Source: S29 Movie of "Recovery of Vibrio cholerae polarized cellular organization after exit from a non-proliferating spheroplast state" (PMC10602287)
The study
V. cholerae, normally a curved rod, becomes a non-proliferating, wall-deficient sphere (spheroplast) when grown with L-arabinose. Many of these spheres carry an excess of periplasm on one side, seen as a translucent area. The authors remove the L-arabinose and film single cells, mostly on agarose pads, to study cell shape, wall synthesis and chromosome organization.

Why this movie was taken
It follows L-arabinose-treated cells in liquid instead of on a pad. Cells of an N16961 derivative strain (exact strain not given for this movie) were injected into a PDMS microfluidic device with micro-chambers 1 µm deep. A syringe pump supplies fresh M9 minimal medium without L-arabinose, which reaches the chambers by diffusion, at 30°C. Single bright-field panel in grey, no fluorescent marker; the methods say each image is reconstructed from a focal stack. One frame every 5 min, 298 frames. No clock or scale bar is visible in the frames provided.

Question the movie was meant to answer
What happens to the shape, periplasmic excess, growth and division of the spheroplasts in a microfluidic chamber after L-arabinose removal, and how does it compare with agarose pads?

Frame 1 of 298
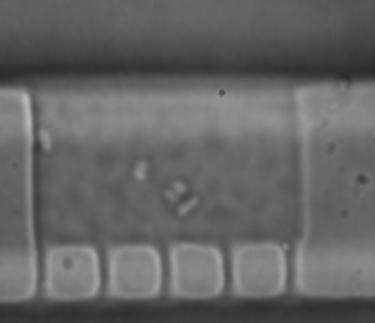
Vibrio cholerae normally holds its curved-rod shape with a peptidoglycan wall between its inner and outer membranes; the elongation machinery inserts new wall along the sides, and the division machinery builds the septum. L-arabinose leaves the cells wall-deficient, so they round up and stop proliferating. In many, the cytoplasm is pushed to one side, leaving a swollen pocket of periplasm under the outer membrane. With L-arabinose washed out by medium diffusing into the chamber, the test is whether a cell that has lost its template can rebuild a wall, reabsorb that pocket, grow and restore a rod, and whether liquid changes the route taken on agarose. The chamber is only 1 µm deep, so swollen cells may be flattened and shape is not entirely free.

The population is sparse: one cell beside the side wall, one isolated, and a cluster of three compact bodies near the chamber centre. They are short and oblong rather than clean spheres, and one in the cluster is nearly rod-like. The bright bodies are probably dense cytoplasm; a translucent periplasm could be lost in the background, so I cannot confirm it here. Two neighbouring bodies might even be lobes of one cell. No growth or division can be judged yet.

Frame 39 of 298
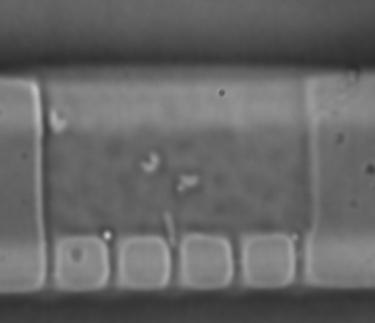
Over these 190 minutes the spheroplasts change shape slowly, enlarge only by about 10 to 20% and do not clearly divide, which suggests that wall repair comes before proliferation. The isolated cell, two-lobed at first, turns repeatedly in the liquid, becomes a crescent by about 95 minutes and keeps that form, and the cell beside the side wall also develops a notch. The cytoplasm is probably curving around a translucent periplasmic pocket, so the excess would still be present, although bent growth of the whole cell could look similar without a membrane or periplasm marker. The two remaining cluster bodies now look joined, consistent with lobes of one cell or with close contact.

The rod leaves the cluster between 40 and 45 minutes, and a rod of the same size, probably the same cell, is at once lodged in a gap between pillars. So fast a move fits swimming or a brief flow, not growth. It later looks longer than before, suggesting that a cell that kept its rod template can elongate while the others are still remodelling. The round body beside a pillar, present from about 155 minutes, probably drifted in; its identity is uncertain.

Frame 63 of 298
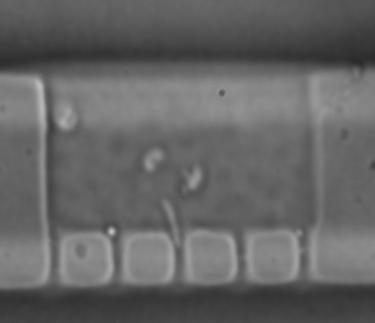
The wall-deficient cells keep enlarging without visibly dividing over these two hours, so biomass synthesis is running ahead of shape recovery. The joined cluster bodies show the clearest change: from about 215 minutes their cytoplasm curves around a round, low-refractility spot, strongest from about 240 to 290 minutes and nearly gone by 315. In pad movies from the same study, fluorescently tagged periplasm sits in a similar pale-to-dark notch, so this is probably periplasm being surrounded by cytoplasm, though an optical halo deepens any notch and turning could hide it.

The cell beside the side wall grows from a small notched body into a broad crescent, then looks like a fuller oval by about 310 minutes. Its cytoplasm may be expanding into the periplasmic pocket, but it may also have turned. The isolated cell remains curved and thickens while its concavity swings to a different side, most abruptly between about 250 and 270 minutes, which fits a loose cell turning better than a pocket being resorbed.

The rod's exposed length increases by roughly 40% with little widening and no visible constriction, supporting elongation by sidewall insertion along an existing rod template, although sliding out of the gap could contribute. The round body beside the pillar is unchanged, so it is probably inert.

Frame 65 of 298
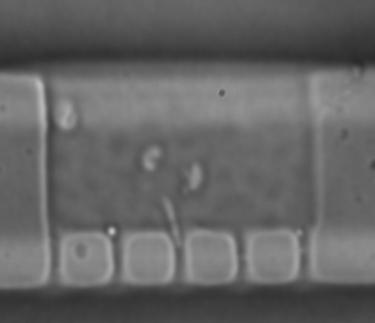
The rod may be starting to divide: it has been evenly dense along its length, and now a faint, slightly less dense break appears near the middle of its exposed part. If that is a septum, FtsZ-directed wall synthesis is already active in the cell that kept its rod form. But the break shows in only one frame, without clear narrowing, so a focus change could also produce it. The rod's length barely changes in these 10 minutes.

The rounded cells have not divided. The isolated cell stays curved and its open side turns slightly, while the joined bodies look smoother and more spindle-like, with a faint side projection still present. Both changes could be turning in liquid rather than wall-driven remodelling. The cell by the side wall retains an internal groove, so its oval outline does not show that cytoplasm has filled the periplasmic pocket.

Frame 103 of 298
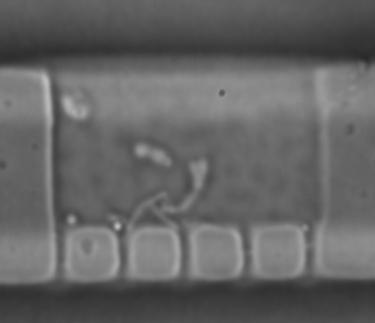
The cells now diverge: the rod proliferates, and one remodelling cell starts building a rod of its own. The faint break seen earlier was very probably a septum, since by 325 minutes, the very next time point, two slender rods replace one, one in the gap and one over a pillar. The rod over the pillar roughly doubles in length by 425 minutes without widening. The gap rod drops out of view after 425 minutes, and by 460 minutes the long, arched rod is replaced by two shorter ones of about the same total length, probably a second division.

The joined cluster bodies were most likely one cell. From about 365 minutes it extends a narrow arm that lengthens to roughly rod width, while its wide, forked end persists. Wall synthesis has probably become confined to a narrow cylinder, so the rod emerges as an outgrowth before the swollen part is remodelled. The arm's tip now meets the rods, so its exact end is unclear.

The isolated cell curls into a near-closed ring by about 395 to 415 minutes, consistent with cytoplasm growing around a confined periplasmic pocket. It then appears as a lobed bar, either straightened or a ring seen edge-on, so neither pocket loss nor division is established. The side-wall cell enlarges but stays crescent-like and undivided.

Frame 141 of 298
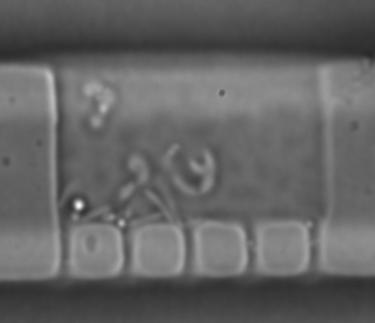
All three remodelling cells now elongate by extending narrow cylinders from misshapen bodies, so wall synthesis can rebuild rod geometry locally before the original swelling is corrected. The forked cell shows this best: by about 555 minutes its arm has a free tip clear of the rods, and it keeps lengthening and curling into a hook at nearly constant width while the fork persists.

The isolated cell forms a bulb with a tail. The bulb looks ring-like around 585–645 minutes, then opens into a hook, so the earlier bar did not mean the curled body had been lost; a periplasmic pocket may remain inside. A narrow waist now sets off the tail, possibly a septum, but separation is unproven.

The side-wall cell unfolds from a crescent into a bent chain of lobes, probably through uneven growth and incomplete constriction.

Meanwhile the regular rods increase to at least six, though overlap and drifting prevent an exact count. The highly refractile sphere present by 615 minutes probably drifted in.

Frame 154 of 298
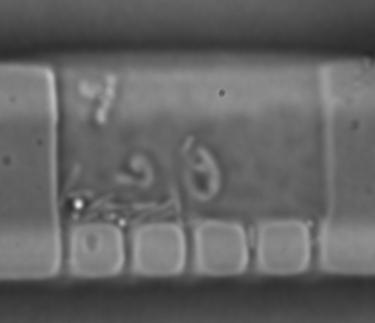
The forked cell probably makes its first division product here, from the new arm rather than the swollen body. A weak point near the arm's tip becomes a clear gap by about 730 minutes, and the short distal piece then turns partly independently by about 765 minutes. A septum formed in the regular-width cylinder would explain this, although a thin connection could remain. The rest of the arm curls toward the persistent fork, enclosing a loop; this is probably a space between bent parts of the cell, not necessarily periplasm.

The isolated cell's tail swings outward while staying joined to the hook, so its waist has not yet completed separation. The side-wall cell's lobed chain straightens into a bar beside its broad lobe, suggesting that rod geometry is improving on one branch, though turning could contribute.

The rods keep lengthening and shuffling, and more now crowd along the pillars, consistent with continued proliferation, but overlaps prevent lineage tracing.

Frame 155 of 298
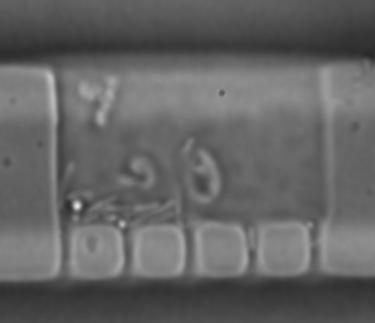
Five minutes is short compared with the hours these cells take to remodel, and none of the three recovering cells visibly changes shape or divides. The forked cell's short distal piece stays just off the arm's tip, with the gap still open and its angle nearly unchanged. The persistent gap supports a completed or nearly complete septum. But the piece keeps its place beside the parent, so a thin envelope link or simple close confinement remains possible.

The isolated cell keeps its bulb, hook and tail, with the waist still joined, and the side-wall cell keeps its broad lobe and adjoining bar.

Only the rods move noticeably: the one lying along the side wall shifts toward it, and the upright one at the pillar gap shows less of its length. Drift, tilting or swimming would explain such quick changes better than growth, and they show that the regular rods are more mobile than the misshapen cells over this interval.

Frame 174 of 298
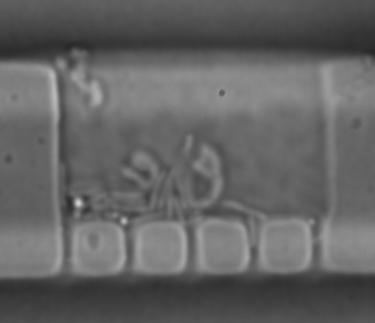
The rods keep proliferating while the misshapen cells lag. More slender rods now fill the space between the isolated and forked cells, many upright from about 835 minutes, probably from growth and crowding. A rod beyond them at the next pillar gap becomes longer or more exposed.

The side-wall cell's bar bends back into a beaded chain, so its earlier straightening was not lasting recovery of rod geometry. By 820 minutes the bar's terminal lobe is gone and a highly refractile body sits in its place, probably that lobe shed or upended, though a sphere could have drifted in. Between 835 and 840 minutes the lobed cell abruptly shifts toward the chamber's open edge and the refractile body is displaced and then lost, pointing to dislodgement rather than growth.

The isolated cell's tail straightens and stays attached, a modest gain in cylindrical growth. The forked cell keeps its swollen end, but by about 855 minutes its two prongs have filled in to a triangle with a paler centre, so a translucent space, perhaps periplasm or thin cytoplasm, now lies within it. Its short distal piece persists with little elongation, so separation has not clearly yielded a growing daughter. Rods now obscure the loop's inner side.

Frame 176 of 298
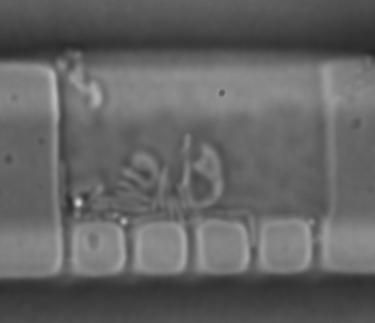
The rods rearrange much faster than any cell here can grow, while the misshapen cells keep their forms, so these 10 minutes mainly show loose daughters moving past slow remodellers. Rods leave the space between the isolated and forked cells, two lie briefly side by side near the wall before shifting again, and the rod at the far pillar gap swings down along the pillar. Swimming, drift or release from crowding could each explain this.

Their departure exposes the forked cell's inner side: its arm runs up from the loop toward the short distal piece, which remains almost in line. A sharper focus midway shows the piece as thinner and kinked, meeting the arm at a notch, which favours a septating chain whose daughter is still held in place, though a fine link is unproven. The same focus shows the fork as a nearly closed triangle with a dense rim and a paler interior, so the space between the prongs belongs to the cell and may hold periplasm or thin cytoplasm.

The isolated cell's bulb shows an inner curl, so its folded body persists. Its hook ends in a blunt tip with the tail starting beside it, so the tail may already be separating, although the two look joined at the usual focus. A rod parallel to the tail is more likely a neighbour. The dislodged side-wall cell stays lobed at the open edge.

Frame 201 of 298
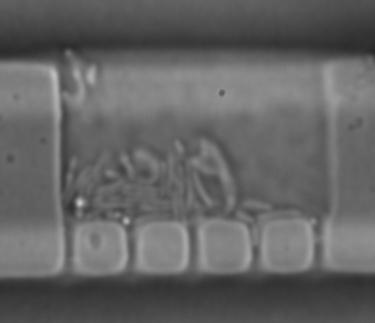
The isolated cell now appears to shed regular rods while keeping its swollen body, so division probably releases normal progeny from the new cylinder instead of repairing the old cell. Its tail becomes notched by about 960 minutes, swings upright by about 970, and by 1000 minutes two short pieces sit beside the curled bulb, probably its first daughters, though one could be a neighbour.

The forked cell's loop narrows between about 915 and 940 minutes: its curved base drops from view, and a straight limb slants across the former loop until it nearly meets the body's lower end, forming a V. Because the two converge on one point, the arm has probably folded sharply back beneath the body; a septum at the bend or a rod slipping in would look similar. The fork persists with its paler centre, and the short distal piece tilts but barely grows, perhaps because it lacks a chromosome.

The side-wall cell's beaded chain smooths into a narrower arc, then shows a gap beside a compact piece from about 990 minutes, suggesting late division or a fold moving out of focus.

Rods multiply and fill the chamber's side-wall half, and some now lie beyond the forked cell along the far pillar.

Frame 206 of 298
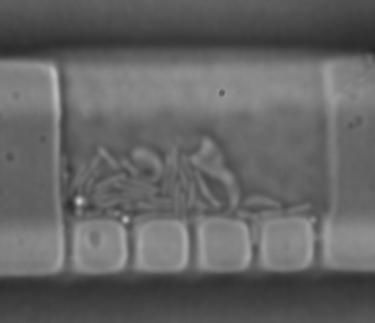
The side-wall cell is lost before its recovery can be judged. Its arc swings across the chamber's open edge by about 1005 minutes, and by 1010 minutes the arc and its compact neighbour are both gone. Loss within 5 minutes fits washout into the feeding channel better than lysis, and leaving together does not show whether they had divided.

The forked cell's short distal piece vanishes from its place between about 1015 and 1020 minutes while the fork stays, so the two had probably separated fully, with close packing holding the piece there. The fork persists, and a narrower bend now sets it off from the arm, possibly a new septum or just flexing.

The isolated cell keeps its curled bulb. The two pieces beside it now lie nearly end to end, one looking longer, so they may be growing daughters, though tilting could expose more of their length. At the far pillar, one rod appears to become two, with one tilting away, probably another division of a regular rod.

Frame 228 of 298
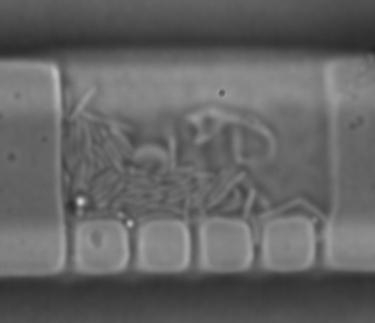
The regular rods now dominate the chamber: they fill a deep, locally aligned layer above the pillars and climb the side wall toward the open edge by about 1135 minutes. Regular cylinders repeat growth and division efficiently, and their crowding probably pushes the large cells outward.

The forked cell shifts abruptly toward the open edge between about 1045 and 1055 minutes, revealing that its arm still bends under and back up. Between 1115 and 1120 minutes, within one interval, it swings over and the loop opens. Freed from the rods, the body, a hooked arm, a sharp corner and a straight inner limb can be followed in one line to a free end, so it is probably a single very long cell that has not divided there, although sister cells held together at the corner could look the same. So sudden a swing fits release from crowding or a pulse of flow better than growth.

Its fork now encloses two small, round translucent spots that keep their places as it turns, perhaps retained periplasm or gaps between lobes. The isolated cell's curled bulb looks more like a cap as rods cover its lower side, so neither swollen parent shows clear shape recovery.

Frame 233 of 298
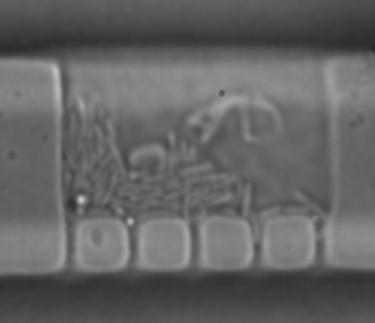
The regular rods keep turning over quickly while both swollen parents hold their form. By about 1150 minutes the rods near the side wall align more closely along it, and several short upright ones stand beside the isolated cell, probably pushed there by crowding. At the far pillar, two rods meeting at an angle part within 5 minutes, between about 1150 and 1155 minutes, one dropping flat along the pillar. They were probably sisters whose septum had closed but whose poles still adhered. A long rod at the neighbouring gap is gone by 1150 minutes, too fast for growth to explain.

The forked cell swings its fork downward, yet its thin limb and corner keep their place beneath the hooked arm, which further supports one long, bent cell, although the join at the corner is faint. Its fork still encloses translucent areas, and the isolated cell's cap again shows a downturned edge around a similar hollow, so any periplasmic excess has not clearly been reabsorbed.

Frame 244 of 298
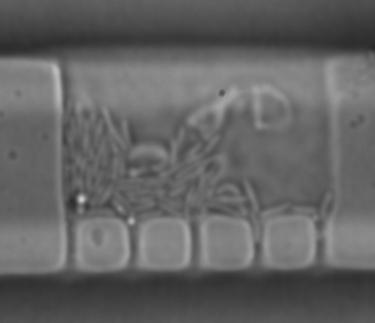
The forked cell may be dividing between its swollen body and its long, hooked arm. The bridge over the bend thins from about 1180 minutes, and by 1215 minutes a faint gap separates the upturned end of the body from the arm. A septum would explain this, although a sharp bend or focus change could hide a link. The hooked arm, thin limb and foot shift outward together as a D-shaped unit, supporting continuity among them. The fork still encloses a translucent spot, so division would not have corrected the swollen part.

The isolated cell's cap now shows a lower rim around a paler centre, consistent with a retained pocket, though rods beneath may contribute.

The rods break their pillar-parallel layer and fan diagonally toward the forked cell, probably driven by growth and crowding. Along the near side wall they reach the open edge by about 1190 minutes, but the leading ones are gone by 1215, probably lost into the channel. Two cells near the pillars look strongly curved, but one arch comes and goes, so turning or overlap is likely.

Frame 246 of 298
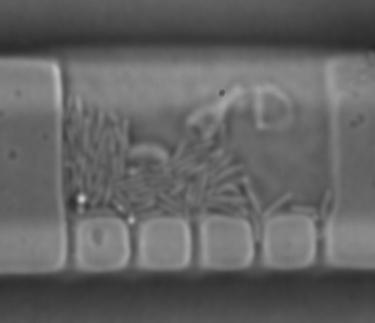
The regular rods repack within minutes while both swollen parents stay undivided in their wide parts, so this is motion and crowding acting on a growing population, not wall remodelling. Beneath the forked cell the rods turn from a diagonal stream into a fan, and the stack by the near side wall becomes straighter and more evenly aligned. At the far pillar, one of two rods lying flat swings upward between 1220 and 1225 minutes, probably a loose sister pivoting about one pole.

The ring-like cell near the pillars is gone by 1220 minutes, supporting turning or overlap; the lower arch persists, so that cell may truly be curved.

The gap between the forked cell's body and its D-shaped arm persists, modestly strengthening the case for a septum. The D stays in place, and the fork still surrounds a translucent spot. The isolated cell's cap loses its clear lower rim as rods fill the space beneath, which weakens my reading of that rim as a retained periplasmic pocket.

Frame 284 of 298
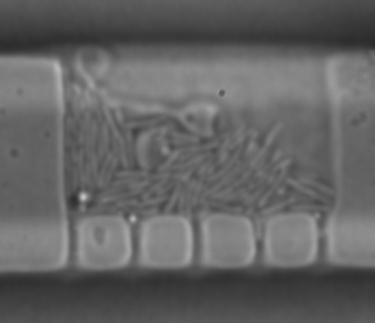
The forked cell now appears to be one long filament rather than a dividing pair. It creeps toward the open edge until 1330 minutes, then flips across between 1330 and 1335 minutes, its arm now pointing toward the near side wall. The curled end moves with it and joins the body through a long limb, so the gap I read as a septum was probably a bend or thin section out of focus. So fast a flip points to flow or sudden release from crowding, not growth. Its forked end encloses two round translucent spots before the flip and at least one after it, so cylinder growth has outpaced correction of the original swelling.

One interval earlier, between 1325 and 1330 minutes, the isolated cell turns about a quarter-turn, showing a dense crescent around a smooth, paler, rod-free area, with the refractile spot formerly beneath the cap now on the opposite edge. This revives the case for a retained periplasmic pocket, with the cytoplasm pushed to one side. The two turns so close together suggest one mechanical disturbance.

Meanwhile regular rods multiply and their layer spreads to the far side wall by about 1375 minutes, so most of the population's growth is coming from normal-shaped cells.

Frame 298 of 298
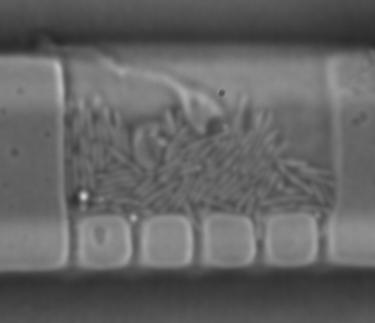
The population ends dominated by regular rods, while the swollen parents still carry their deformities. The forked cell's curled end disappears between about 1415 and 1425 minutes, and its limb then reaches around the wall corner into the channel. Flow probably pulled the curl open, meaning it was a flexible bend, although the end could have broken off.

Rods keep pushing outward, reaching the open edge by about 1475 minutes. Between 1480 and 1485 minutes those between the near side wall and the forked cell are lost, and its limb bows free. Such abrupt loss fits washout, so visible numbers understate growth.

A rounded, less refractile area becomes distinct between the fork's prongs from about 1440 minutes, perhaps a periplasmic bleb or just a gap, while a smaller translucent spot persists inside the fork. The isolated cell keeps its dense crescent and paler side. Neither swollen body visibly divides or regains a rod, so proliferation does not require the old body to be repaired. In one pad movie from the same study a horseshoe-shaped cell likewise keeps a swollen cap, but rods already crowd beside it by about 400 minutes, so the deformity is not peculiar to liquid, whereas the scarcity of divisions may be.

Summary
V. cholerae keeps its rod shape through a peptidoglycan wall extended along its sides and split by septa. After L-arabinose removal, the compact cells first enlarge without clear division, while one cell already rod-like at the start elongates and becomes two at 325 minutes. Its descendants probably supply most of the later rods. From about 365 minutes, the forked cell extends a narrow arm from its swollen body, and by about 700 minutes the isolated cell is a curled bulb with a tail and the side-wall cell a lobed chain. The forked cell probably releases a short distal piece by 730 minutes, which barely grows and vanishes by 1020 minutes. The isolated cell's tail probably yields two pieces near 1000 minutes. The side-wall cell is lost at about 1010 minutes, probably by washout. Regular rods fill much of the chamber by 1485 minutes, while the forked and isolated cells remain large and deformed.

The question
This movie answers partly. Misshapen cells grow and make rod-like extensions in liquid (frames 103 and 176), and some probably divide there, but no swollen body is seen becoming a rod. A periplasmic excess cannot be confirmed at the start. The forked cell's low-refractility notch at about 240–290 minutes, the round spots in its fork (frames 233 and 298) and the isolated cell's pale-sided crescent suggest enclosure or retention, but halos, gaps or folds could look alike. Regular rods proliferate strongly, yet their ancestry is untraceable and may lead mainly to the initial rod, so they do not prove spheroplast recovery. In three pad movies from the study (S1, S4 and S8), notching, ring-like folding or branched outgrowth also occur, in some with a lasting swollen part. There, outgrowths form by about 350–380 minutes, as here, but clusters of rods surround the old body by about 500 minutes. The route thus looks similar in liquid, with division later and rarer in these few cells.

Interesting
1. The forked cell grows a long arm of nearly uniform width while its swollen end persists (frames 103–298). In round Bacillus subtilis cells, rods emerge from small bulges where MreB motion becomes oriented and reinforces the rod locally (PMC5854468); a similar mechanism is plausible but not shown here. Pulse-labelling with fluorescent D-amino acids alongside tagged MreB would test it.

2. The forked cell becomes very long with few, uncertain divisions while neighbouring rods multiply; an apparent septum near 1215 minutes was probably a bend, since the parts later flip as one. Distorted geometry may disturb septum placement or chromosome segregation, and its short piece may lack a chromosome. I am moderately sure of the division deficit, less of its cause. Tagged FtsZ, DNA stain and origin markers for both chromosomes would test this.

3. The isolated cell still shows a dense crescent beside a paler area after about 24 hours (frame 298). New growth may leave an old periplasmic pocket uncorrected, as in the pad movie of failed engulfment whose cell passes through a similar horseshoe and ring. Confidence is low to moderate, because turning and overlap mislead. A periplasmic fluorescent protein with inner- and outer-membrane markers, imaged in three dimensions, would distinguish a pocket from a fold.

